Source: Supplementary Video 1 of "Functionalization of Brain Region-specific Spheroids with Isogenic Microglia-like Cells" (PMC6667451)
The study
The authors derive microglia-like cells from human induced pluripotent stem cells (mainly the iPSK3 line), characterise them, and co-culture them with dorsal or ventral forebrain spheroids made from the same stem cells.

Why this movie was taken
It is part of the functional tests of the microglia-like cells, filmed here without spheroids according to the caption. Microglia can sense ATP/ADP through purinergic receptors such as P2RY12. In the calcium assay, cells were replated on Geltrex-coated wells, grown overnight and loaded with the calcium dye Fluo-4 (presumably the green signal; brighter when intracellular calcium rises). The dye medium was then replaced with buffer containing 10 µM ADP. The caption places the movie after ADP addition; whether any frame precedes it is not stated. Single green fluorescence panel, with no labels, clock or scale bar in the frames shown; 20 frames, frame interval and scale not given. The paper does not identify individual objects in the field.

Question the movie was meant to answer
Does intracellular calcium in the microglia-like cells change when ADP is added, and if so, in which cells and when?

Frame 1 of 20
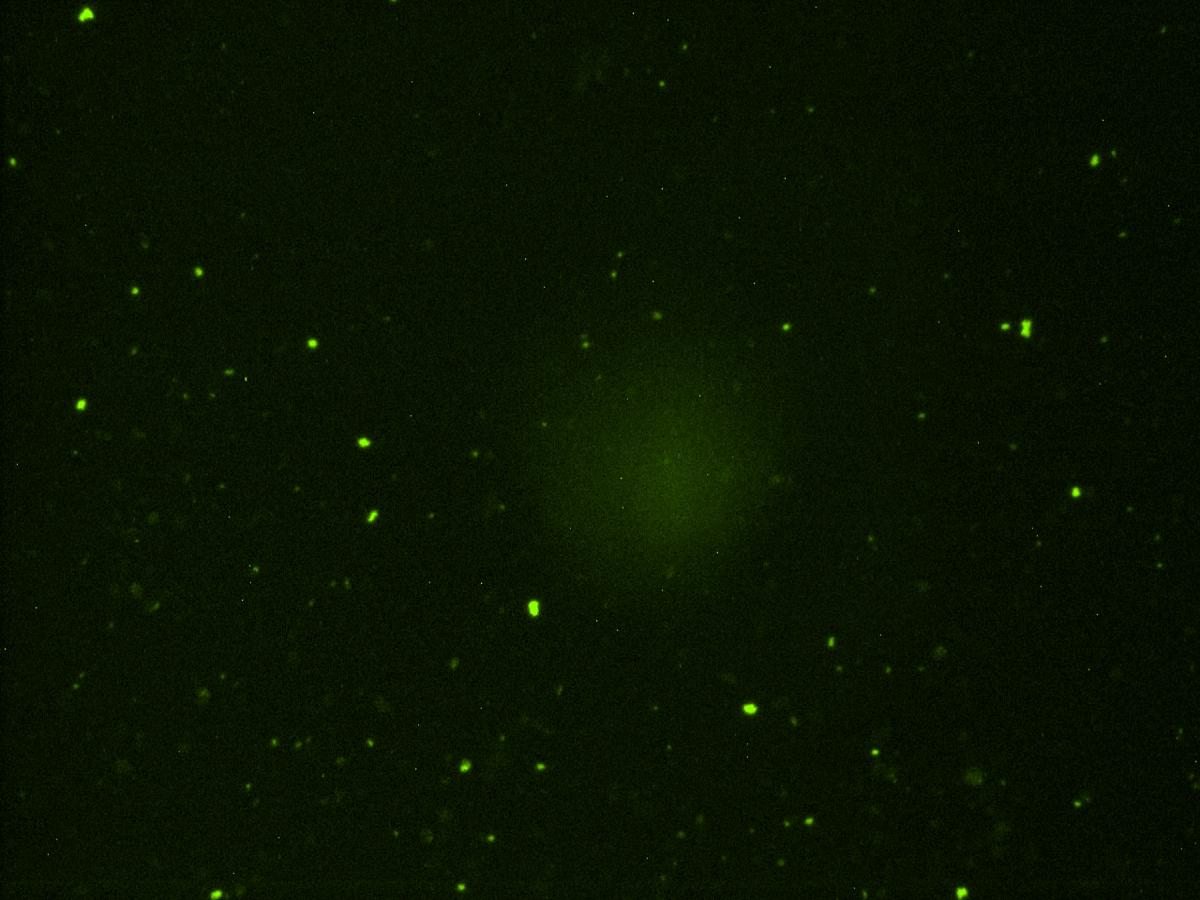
These are microglia-like cells, human stem-cell-derived counterparts of the brain's resident immune cells, sitting sparsely on Geltrex and loaded with Fluo-4. Microglia read extracellular ADP and ATP as signs of nearby cell damage. In other human stem-cell-derived microglia, ADP acts mainly through P2RY12 and P2RY13; phospholipase C then makes IP3, which opens calcium stores in the endoplasmic reticulum. There the signal has two phases, a rapid peak followed by a raised level lasting several minutes [PMC8906810]. The experiment asks whether 10 µM ADP triggers such a rise here.

At this moment the population is very uneven: a couple of dozen compact, separate bodies, probably rounded cells or small clumps, are bright, while many others are barely above background. Fluo-4 brightness also depends on dye loading and cell thickness, so a bright cell could hold high calcium, carry more dye, be damaged, or already be responding, since ADP may be present. The smallest specks may be debris. The broad central haze has no cellular outline and is probably out-of-focus or uneven light, so I would not count it as a calcium signal. A response can only be judged by each cell's change from here.

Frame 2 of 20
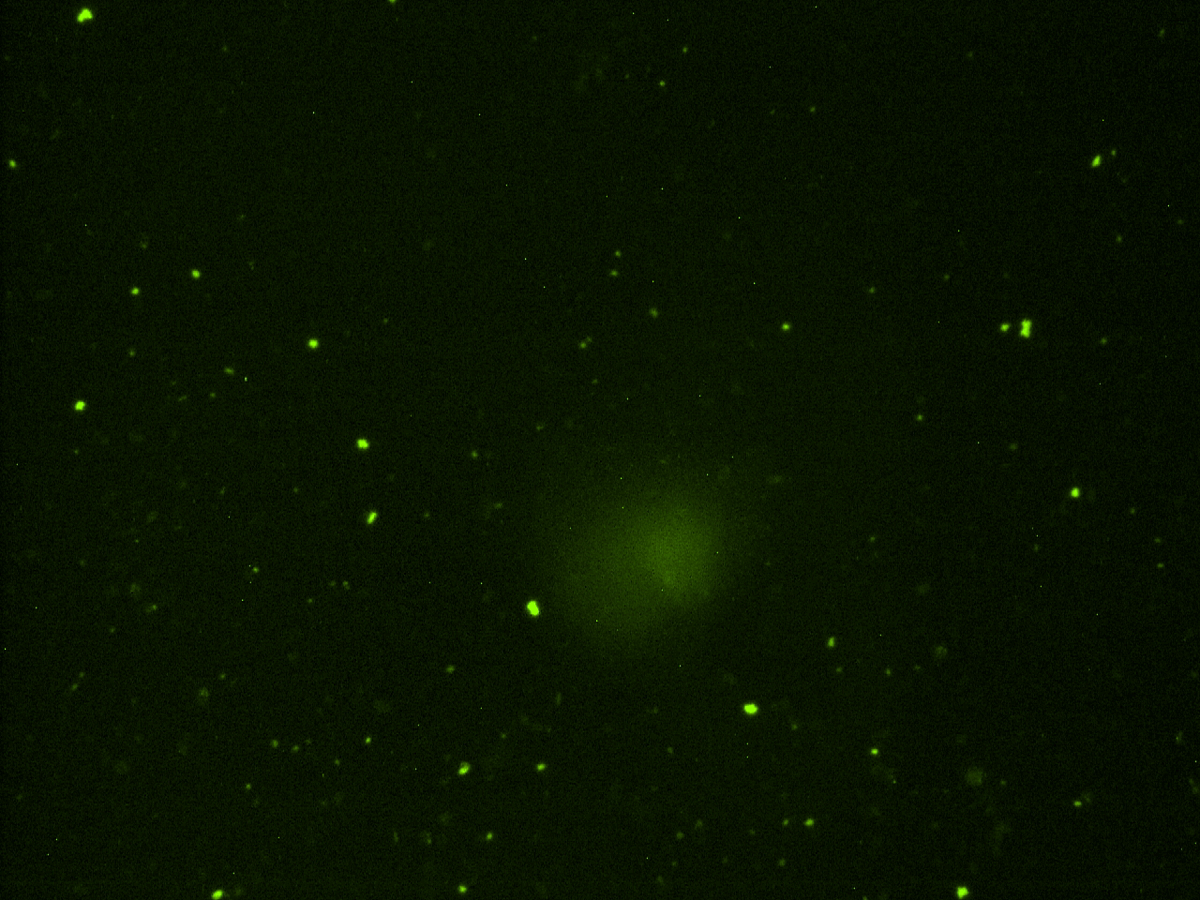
The microglia-like cells show no clear calcium response over this interval: the bright bodies stay bright, the dim ones stay dim, and no group of cells lights up together. Either ADP has not yet triggered a rise, an earlier transient has already passed, or these cells respond too weakly to see here. Steady bright cells fit heavy dye loading or persistently high calcium better than a brief store-release spike, though saturated cells could hide a further rise.

The two-lobed body beside the haze has tilted slightly, and a few dim cells have shifted a little. That could be cell movement or loosely attached cells rocking in the buffer.

The haze has shifted relative to the attached cells and become more compact, so my earlier suggestion of uneven light now looks unlikely. It is probably an out-of-focus floating clump of labelled cells or debris drifting above the layer, and its brightening cannot be read as calcium entering the attached cells.

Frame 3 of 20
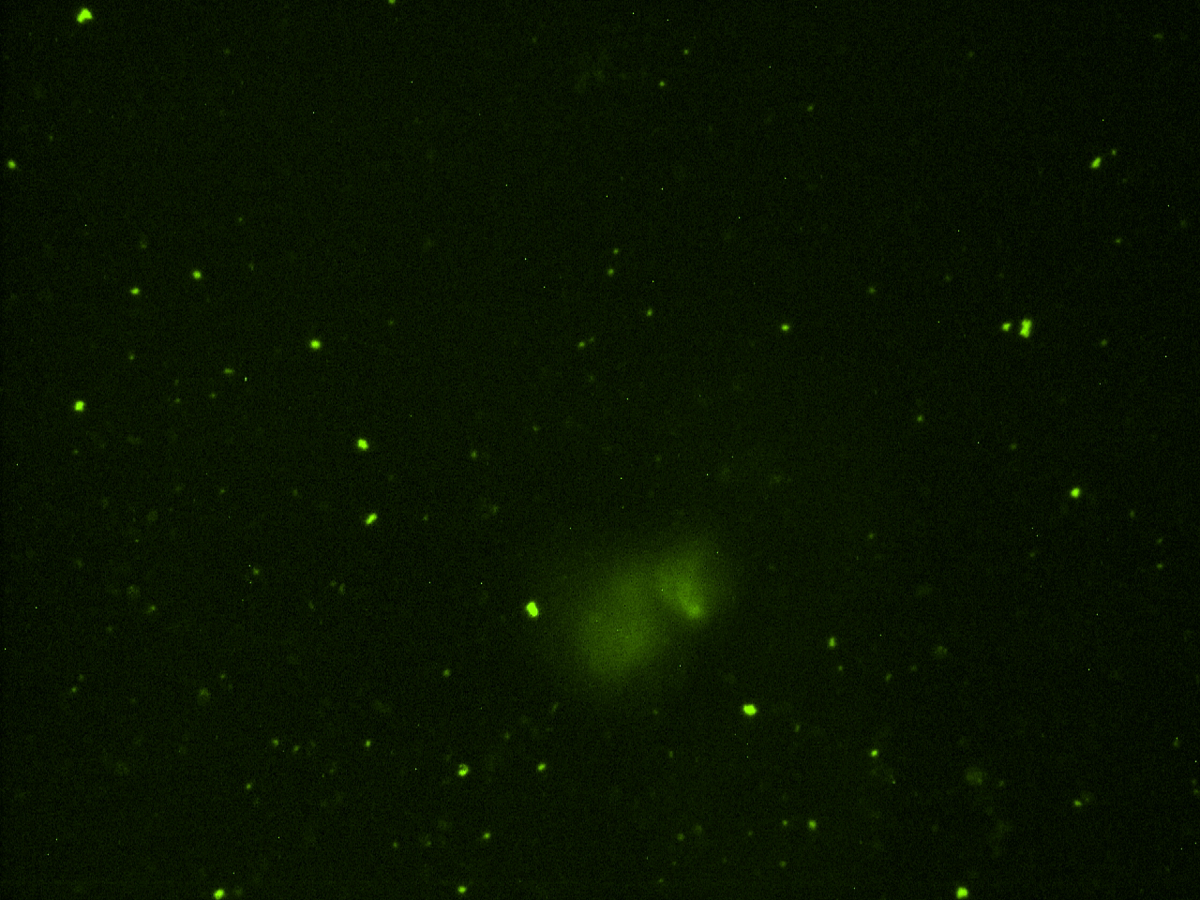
The attached microglia-like cells still show no ADP response that I can detect. The bright cells hold their intensity, and no dim cell rises into the bright group. Two intervals without change make a slow, population-wide calcium rise in progress less likely, but a brief transient could fall before the movie or between frames, and some of the brightest cells are saturated.

The floating material has resolved into two lobes, one broad and diffuse, the other smaller with a concentrated bright tip. It is probably a loose aggregate of dye-loaded cells, or two aggregates, settling or turning toward the focal plane. The tip brightens as its outline sharpens, which points to focus rather than calcium entry.

Nearby, a faint elongated body has changed angle, and most of the small bodies that move shift slightly the same way as the floating material, while most bright cells stay nearly in place. A shared direction favours weakly attached cells or fragments carried by a gentle current in the buffer, though without the frame interval, active crawling remains possible for some.

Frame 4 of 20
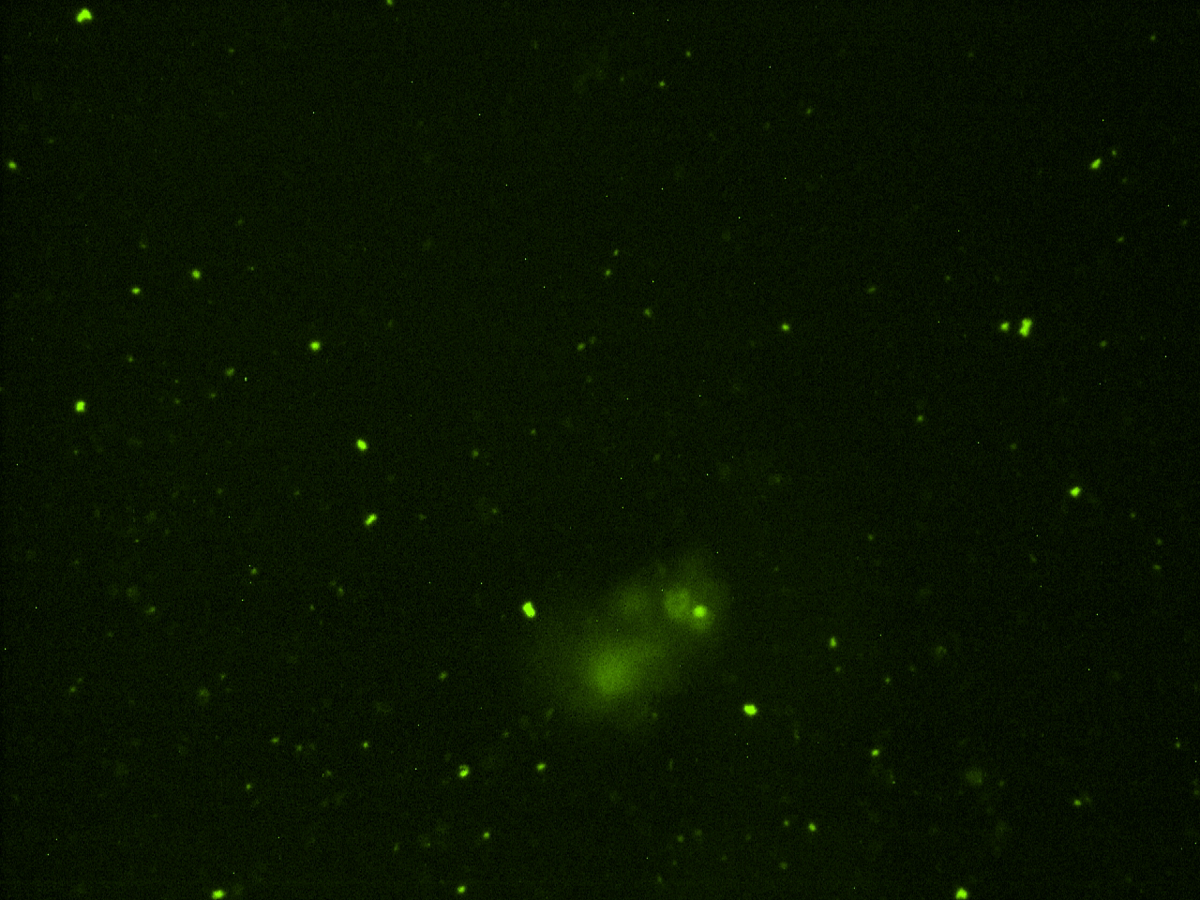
The attached microglia-like cells still give no detectable calcium response to ADP: bright cells remain bright, and no dim cell joins them. The only strong local change is in the floating material, which now looks like a loose cluster of at least four parts rather than the two lobes I described earlier. One is a compact bright body about the size of the attached bright cells, beside two fainter round discs and a broad haze with a brighter core.

The compact body is probably a dye-loaded cell or small clump coming near focus, while its neighbours lie at other depths; the discs are probably defocus blur, not enlarged cells. Because the bright tip became rounder and sharper as it brightened, settling or turning explains it better than calcium entry, although a simultaneous rise cannot be excluded.

The two-lobed cell beside the cluster has moved slightly away from it, perhaps nudged by fluid around the drifting cluster, which fits weak attachment; active movement is also possible.

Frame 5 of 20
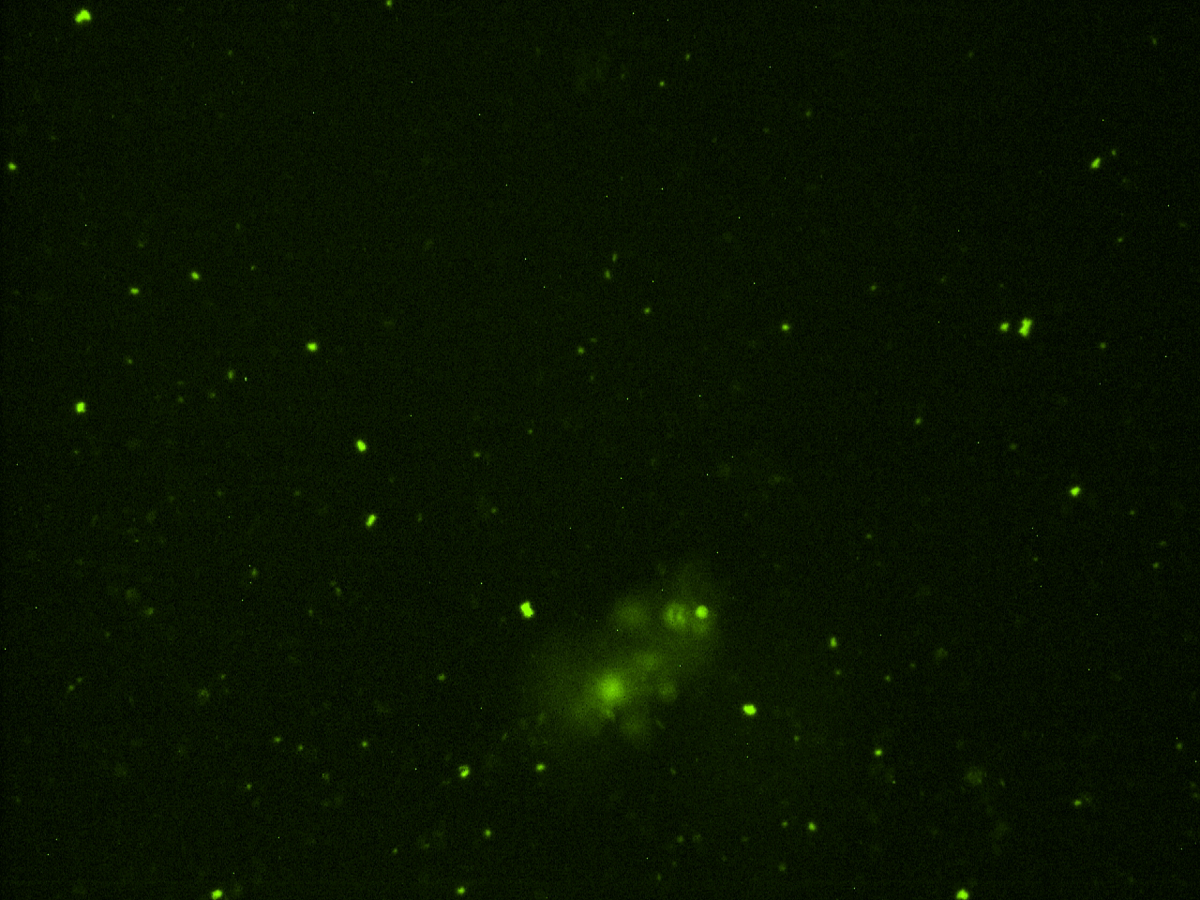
The floating cluster is probably still settling toward the attached layer, and the microglia-like cells on the Geltrex show no detectable calcium response to ADP. Their bright and dim members keep their ranks while the cluster changes beside them.

The compact body in the cluster now has a crisp, round edge, as expected of a rounded, dye-loaded cell reaching focus. The disc beside it has resolved into two or three narrow bands, supporting the idea that it was a blurred view of smaller parts, perhaps several cells or fragments. The broad haze has condensed around a brighter core, and several fainter bodies have emerged around it, so the aggregate holds more pieces than I counted before. A calcium rise alone would brighten these bodies without sharpening or separating them, although it could accompany the focus change.

The disc and core have shifted more than the compact body, so the pieces are probably loosely joined or the aggregate is turning. The nearby two-lobed body looks more notched, perhaps two adhering cells rocking.

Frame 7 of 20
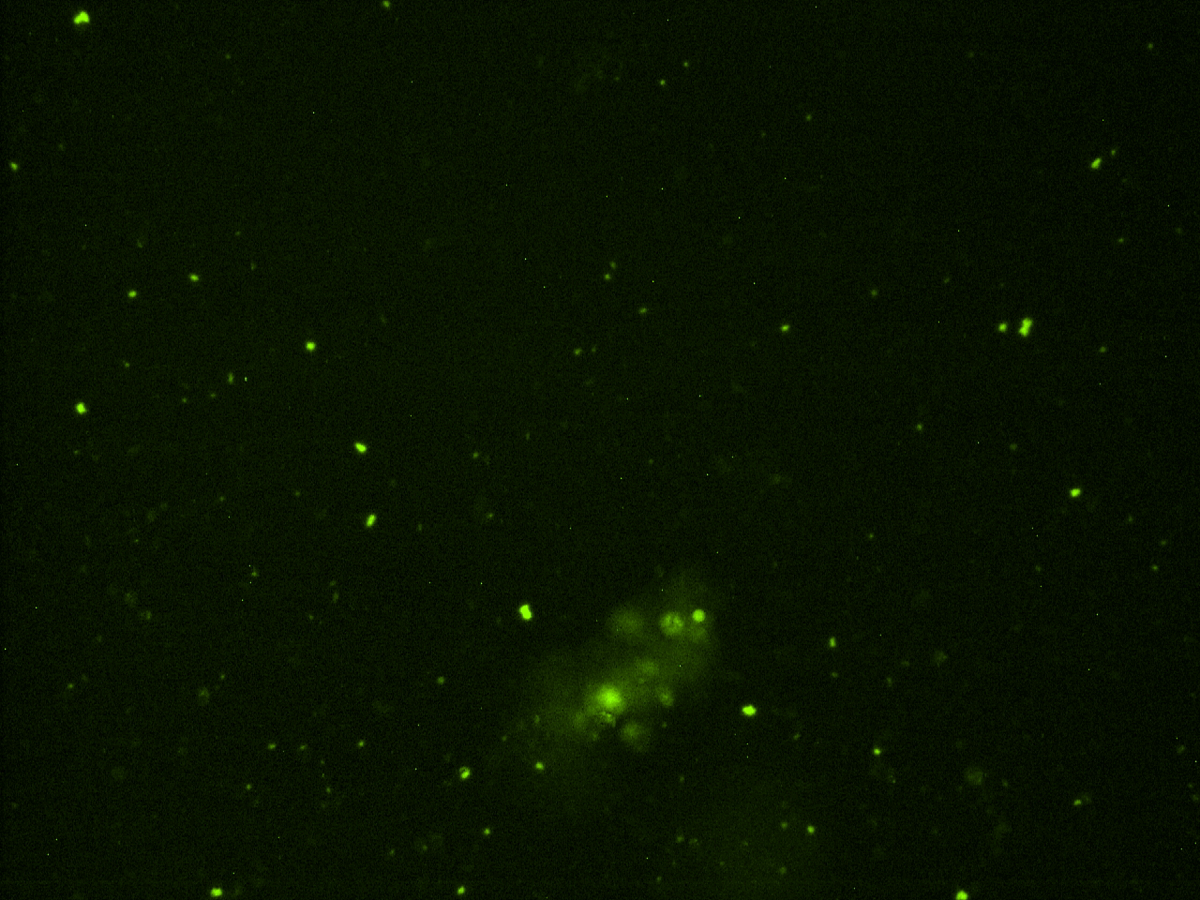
The floating aggregate keeps turning or settling, while the attached microglia-like cells still show no calcium response to ADP: none of the dim cells rises and the bright ones hold.

Within the aggregate, the central core brightens and tightens, mostly in the first half of the interval, and small sharp fragments now show at its edge, so this part is still coming into focus. The compact round body keeps its width and its brightness above the surrounding haze, as expected of a rounded cell already near focus with steady calcium. The core shifts about twice as far as the compact body. This uneven change fits an aggregate rotating or deforming as it settles better than a shared ADP response.

The banded disc now looks like one round body with a patchy interior. My suggestion of several cells is therefore less certain: it may be a tight clump, or one large cell with dye trapped in vesicles or organelles, a known behaviour of Fluo-4.

A second, very faint haze passes behind the aggregate, in the direction the aggregate itself drifted. It is probably more suspended material in the same current.

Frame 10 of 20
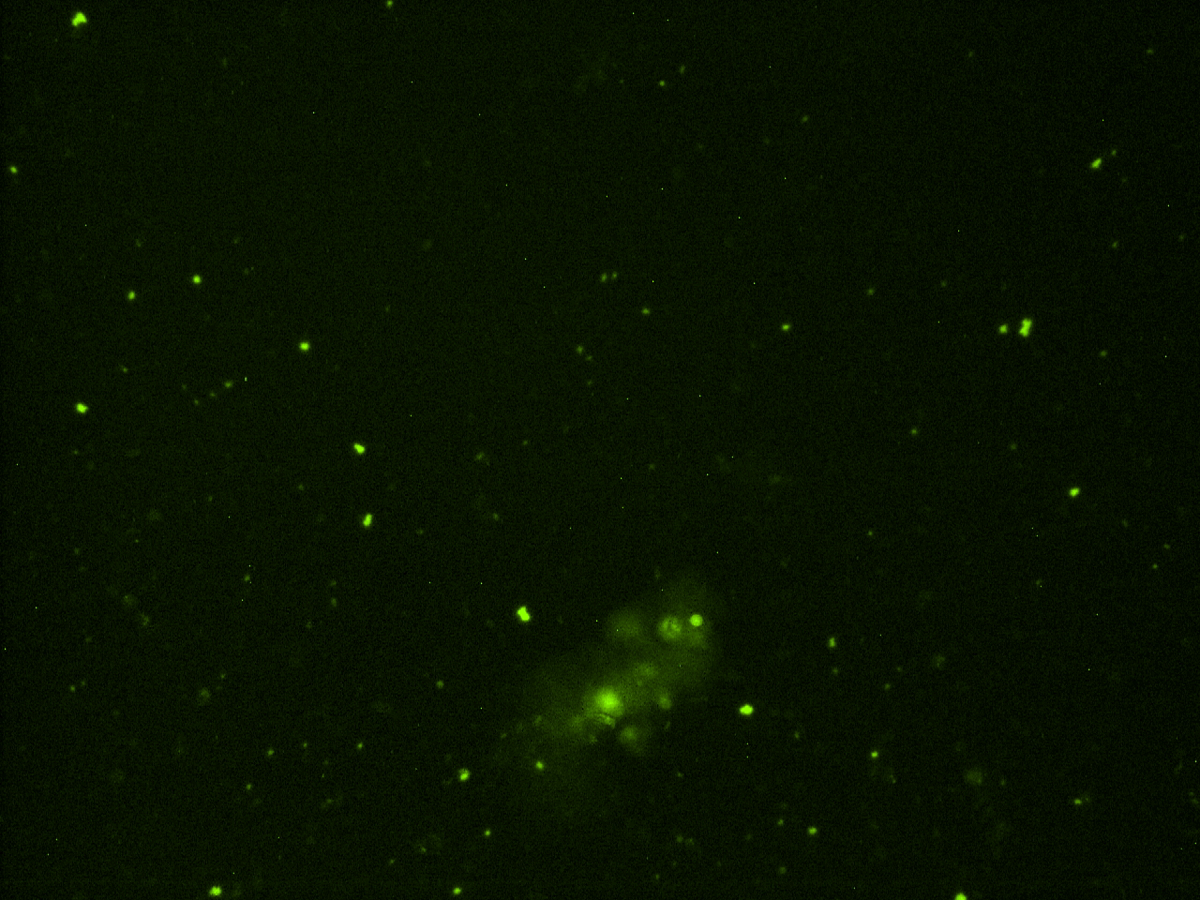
The microglia-like cells on the Geltrex still show no calcium response to ADP: the bright cells hold their level within a few percent and no dim cell joins them. Even a slow, population-wide rise now looks unlikely within the filmed period, although saturation could hide changes in some of the brightest cells. If anything, the cells have dimmed together by about 5% since the first frame, which could be bleaching, dye loss or a slow fall in calcium.

The floating aggregate has nearly stopped changing, as if it has almost settled. Its compact body, patchy disc and core shift the same way by similar small amounts, so its members are probably bound together more firmly than I suggested. The fragments beside the core now form curved bands, perhaps a folded membrane or the edge of another cell turning into focus. Neither the compact body nor the core brightens clearly, giving no sign of a calcium rise there.

The second faint haze slides out of the field. Many small settled bodies shift the same general way as the haze and the aggregate, while several bright cells do not move at all, so the stage is not drifting. A gentle current carrying suspended material and tugging loosely held bodies explains this best; firmly attached cells resist it.

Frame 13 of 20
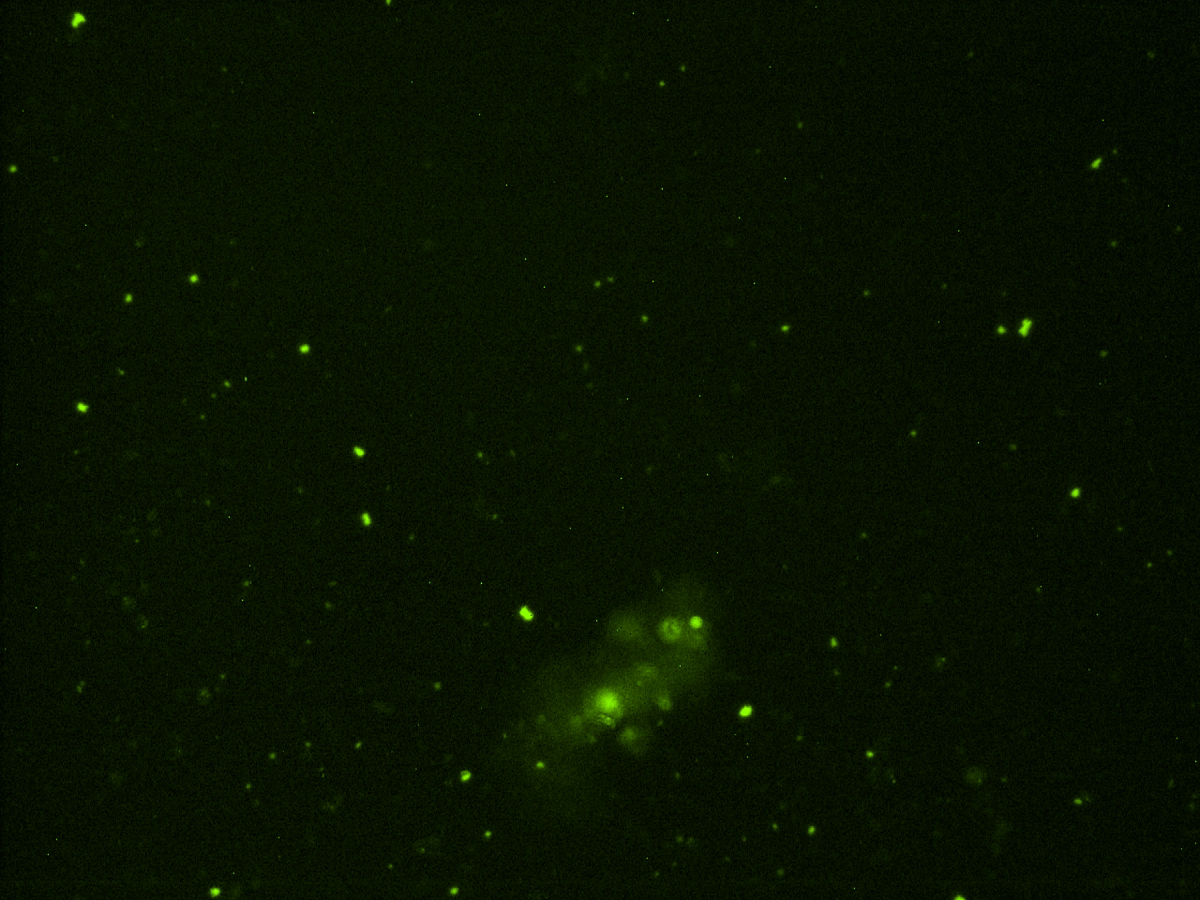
The attached microglia-like cells keep moving without any detectable calcium response to ADP. Bright cells stay bright, and no dim cell rises clearly above its usual flicker.

The elongated bodies on either side of the aggregate, and another farther from it, turn slowly in place while keeping their brightness. Their orientation changes progressively over the interval, which fits simple back-and-forth rocking less well than I suggested. Cells pivoting on weak attachments in a gentle flow, or slowly shifting their grip on the Geltrex, could both do this. The two-lobed body now edges toward the nearly still aggregate, so my idea that the drifting aggregate nudged it has less support.

Within the aggregate, the compact body and patchy disc shift slightly together, and the disc looks more ring-like, with a curved inner band. It is probably a cell or tight clump in slightly altered focus, with dye unevenly distributed. The core's steady brightness again gives no sign of a calcium rise.

